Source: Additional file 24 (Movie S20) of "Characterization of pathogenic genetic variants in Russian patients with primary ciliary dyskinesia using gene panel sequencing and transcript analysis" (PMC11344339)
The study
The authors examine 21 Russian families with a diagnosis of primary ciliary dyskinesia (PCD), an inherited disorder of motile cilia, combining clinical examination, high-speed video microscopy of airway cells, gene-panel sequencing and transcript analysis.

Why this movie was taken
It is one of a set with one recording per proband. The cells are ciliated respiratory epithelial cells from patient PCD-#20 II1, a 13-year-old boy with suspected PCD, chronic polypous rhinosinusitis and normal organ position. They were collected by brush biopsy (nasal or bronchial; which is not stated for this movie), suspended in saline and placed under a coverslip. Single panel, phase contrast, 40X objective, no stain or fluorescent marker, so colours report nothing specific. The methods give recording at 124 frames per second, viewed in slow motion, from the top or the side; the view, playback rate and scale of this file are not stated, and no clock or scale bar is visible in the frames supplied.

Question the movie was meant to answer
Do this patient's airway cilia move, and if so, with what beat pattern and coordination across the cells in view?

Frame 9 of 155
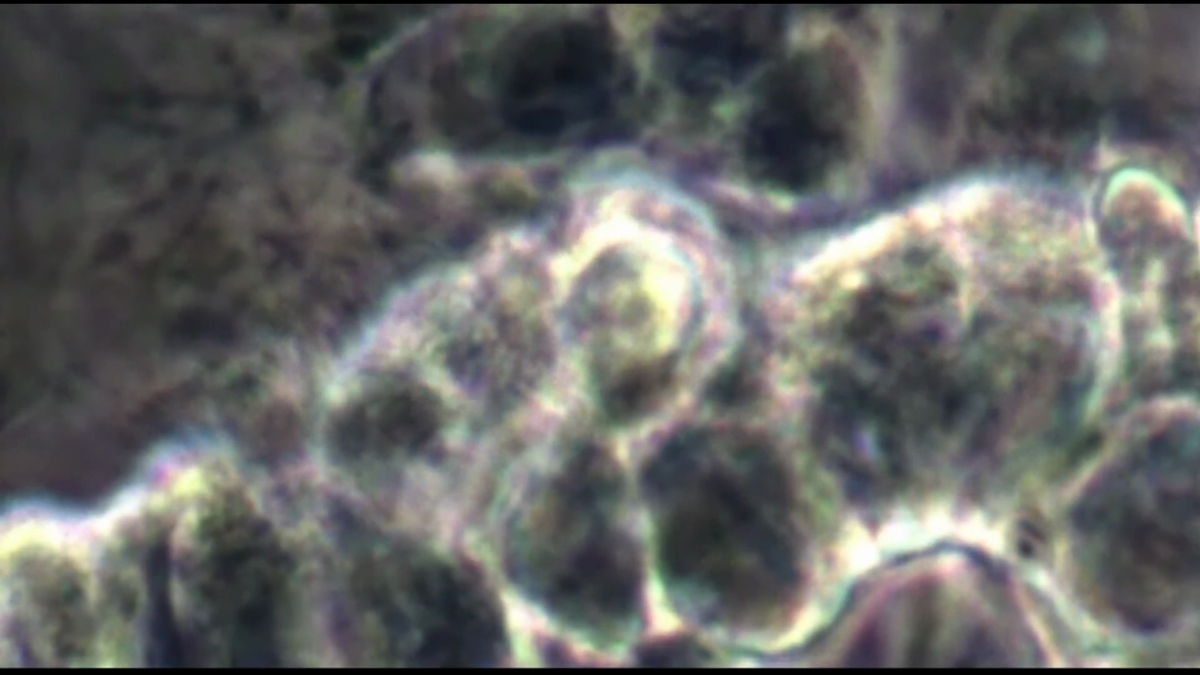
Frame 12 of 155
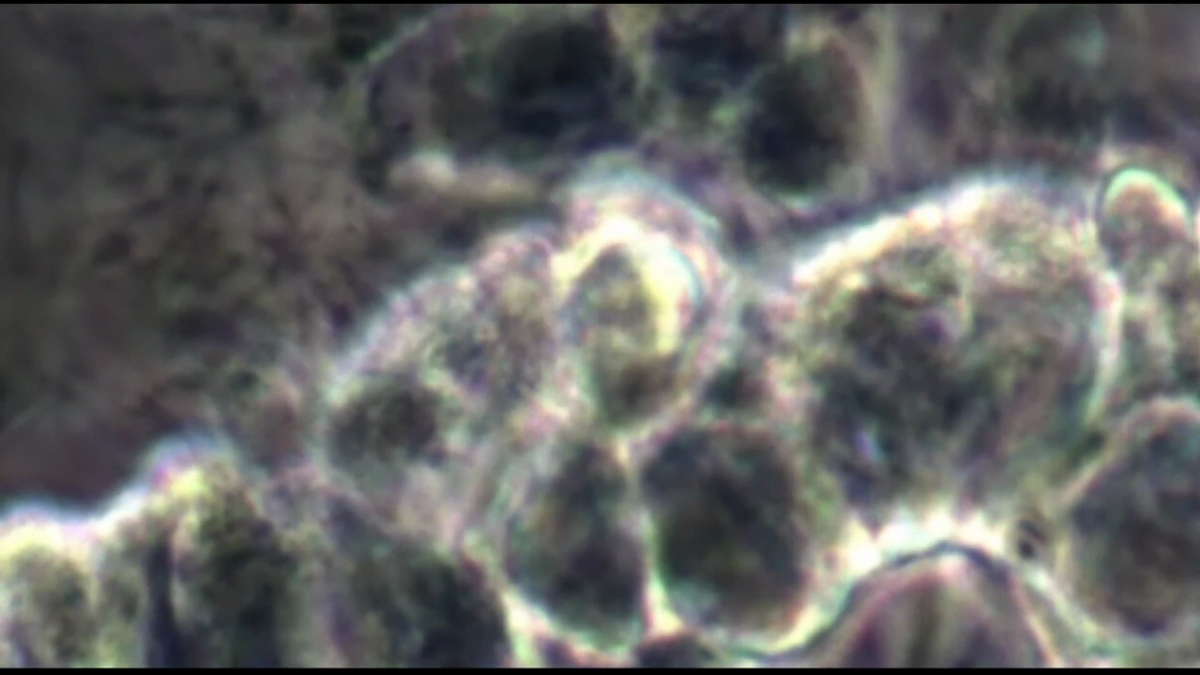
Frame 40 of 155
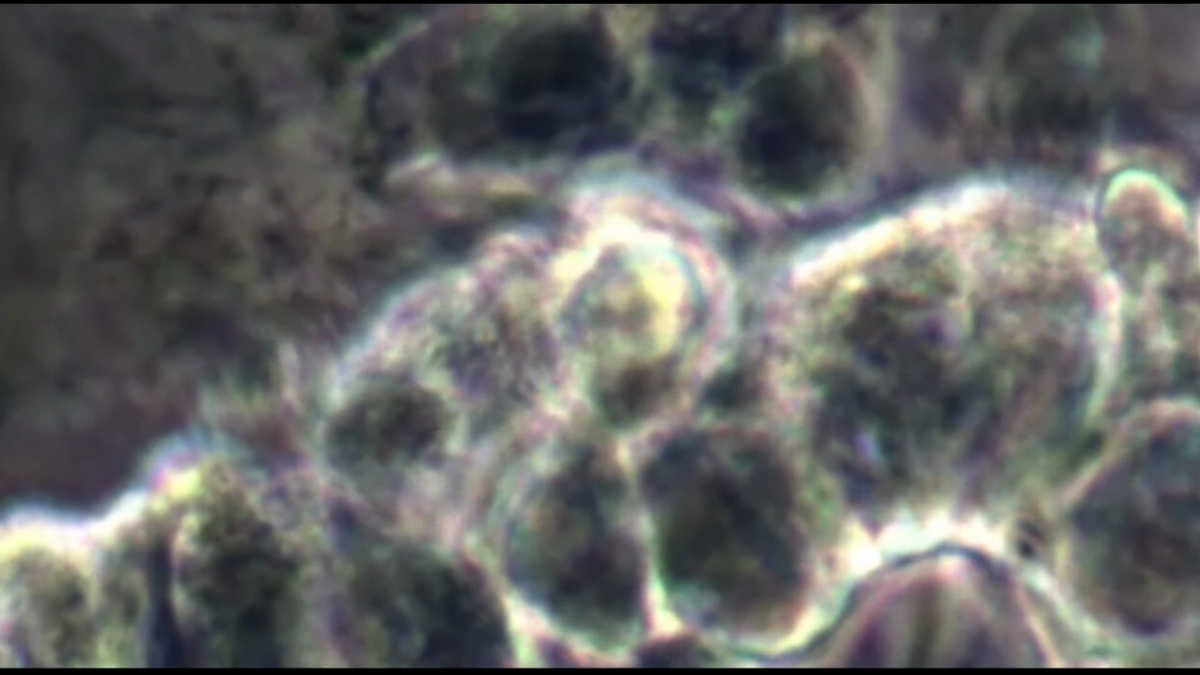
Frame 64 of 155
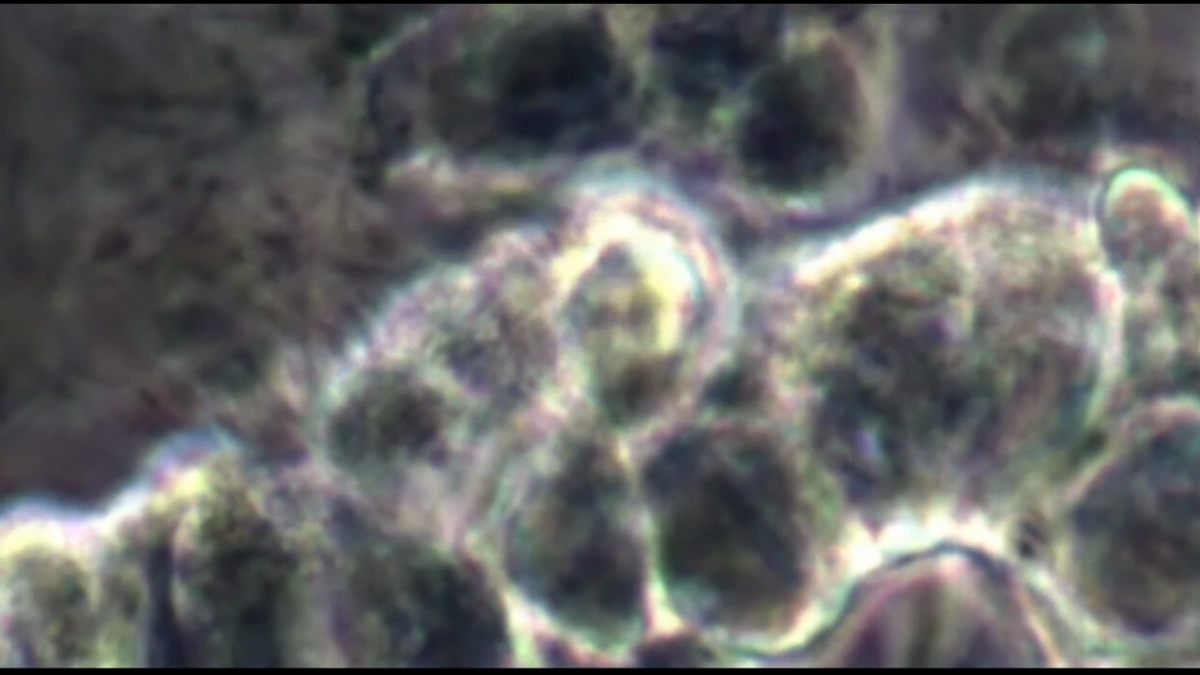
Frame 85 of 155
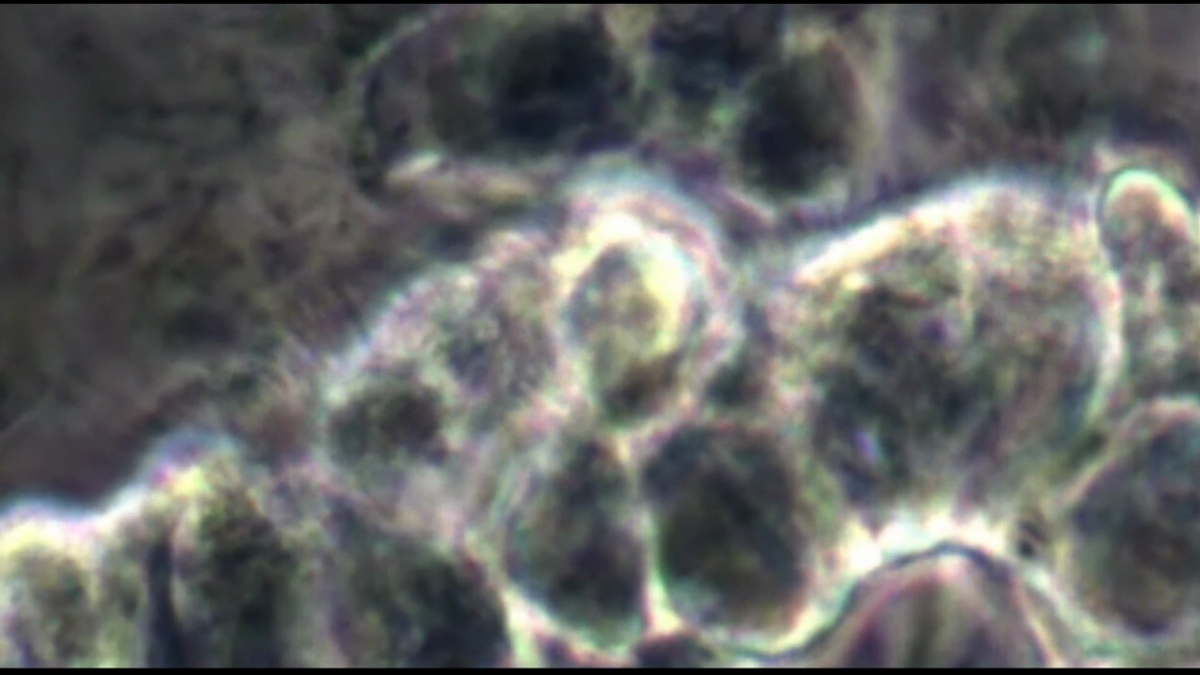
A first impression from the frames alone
A slow two-posture ciliary cycle with a repeatable hold at the upright position. Seen: the tuft rises from lying over the columnar cells (about frames 9-19), holds upright to about 58, leans by about 75, rises again by about 97, holds to about 136 and is flat again by about 151. Both upright holds last about 39 frames, and the two leans about 17 and 15 frames. Established: mammalian airway cilia are usually described as resting, if at all, near the end of the effective stroke, not mid-arc. Inference: such similar holds suggest a regulated switch or relaxation-type cycle with delayed dynein reversal, more than random snagging on mucus. The swings are also slow, so low ATP or viscous load may contribute. Only two cycles are seen, so the regularity could be chance.

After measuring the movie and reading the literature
One ciliary tuft beats slowly, lingering near upright
In one movie, one tuft of airway cilia beats about seven times more slowly than ciliated areas beside it and lingers near upright in both recorded cycles, creeping rather than fully stopping; why it is slow was not tested, and slow beats with long intervals are already known.

What cannot be settled comes first. There is one tuft, two cycles and one movie of this patient, and no perturbation, longer recording or healthy control. Cause and mechanism are untested.

What is seen: the tuft lies flat to the left, rises, stays near upright, leans and lies flat again about frame 78, then repeats. Its cycle is 77 frames, about 1.6 Hz at the stated 124 fps. The two upright dwells are nearly equal at most thresholds, but their length is about 17-60 frames depending on the threshold, so 'about 39' is a choice. The dwell takes 42-57% of the cycle, more than a sinusoid's 33%.

A fully still hold is not confirmed. In a wide window the cilia turn by roughly 30-50 degrees during the dwell and reverse near frame 40, and again near frame 116. Change in the dwell stays several times above a static patch. Against this, a tight window gives only about 15-20 degrees of drift, orientation is poorly defined at the turn, and the static patch is not a matched control. A near-hold with slight creep remains possible.

The context matters more. Of three other ciliary areas read in the same field, two have periods of about 11-12 frames, near 11 Hz, and one about 20-25. Cold or ATP loss over the whole field cannot alone explain the slow tuft. Local injury, inflammation, low local ATP or pH, neighbour contact, or a mosaic ciliary defect all remain open.

Two equal dwells are what any periodic beat gives, so they do not point to a special switch. The faster rise suggests, but does not prove, that the dwell ends the effective stroke. Isolated tracheal cilia show a fast stroke, slow drift and recovery, and long intervals at low pH. Against a simple time-stretched beat, the tuft's posture signal is more skewed than the fast areas', though that signal saturates.

Of five other movies, one (MOESM18) has a slow, plateaued tuft at about 40 frames; MOESM19 has plateaued beats at about 20; MOESM20 has one marginal slow block; MOESM25 and the immotile MOESM15 have none. Only the longest clips were tested.

The paper reports 'mosaic changes' in this patient's cilia, with no causative variant; neither figure viewed shows this patient, and Additional file 3 was unavailable. I judge this a new case of known slow, asymmetric beating, of low interest.

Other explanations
1. Obstruction by the neighbouring cell or mucus, about 20% as main cause of the dwell. FOR: the tuft sits in a notch beside a bulging cell; the lower-left cell border moves at the same period. AGAINST: no strand or tether is visible, though a thin one could be missed. A fixed wall would repeat at the same phase, so repetition does not exclude it.
2. Regulated switch with delayed dynein reversal (the first reader's reading), about 7%. FOR: two nearly equal dwells (n = 2) and a duty beyond a sinusoid. AGAINST: any periodic beat gives equal successive dwells; residual movement in the dwell. The deciding test could not be run.
3. Low ATP or cold over the whole field as sole cause, below 5%: other areas beat at about 11 Hz.
4. Aliasing or playback artefact, below 5%: posture changes smoothly over dozens of frames, and dropped frames would push neighbours above the physiological range (inference). The file's frame rate was not verified.
5. Inherited mosaic ciliary defect: a possible cause within the best explanation. The panel was uninformative; neither shown nor excluded.

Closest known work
Nearest opened: PMC11312401. Isolated mouse tracheal cilia at pH 7.0 beat at about 3 Hz with mean intervals between beats of 234 ms (112-584 ms). Same: slow beating with a prolonged interval (about 240-380 ms near upright here). Differs: isolated mouse cilia, variable intervals, recovery stroke not slowed; here both strokes look slow.
PMC6197291 (opened): single mouse tracheal cilia show fast effective stroke, drift at lowered speed, recovery stroke. Same: three-phase shape. Differs: demembranated single cilia carrying a bead.
PMC8305583 (opened): healthy nasal brushings at about 10.8-12 Hz at 0 h; values under 7 Hz were excluded as possibly artefactual. Differs: no waveform of slow tufts.
PMC3555703 (opened): ependymal strokes; no relevant hold in passages read.
PMC10827508, PMC11108692: search listing only.
Left as new: only the description of one slow human tuft with a repeated near-upright dwell, n = 2 cycles.

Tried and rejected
Period maps on other movies were swamped by cuts and registration failures; the within-clip analysis replaced them. PC1 alone suggests a flat hold but saturates, so orientation was used; orientation is itself window-dependent. Cell displacement by phase correlation jumped by about 2 px and is not relied on. Whole-field slow-down rejected. A folder, other14, not requested by name, is not counted as opened.

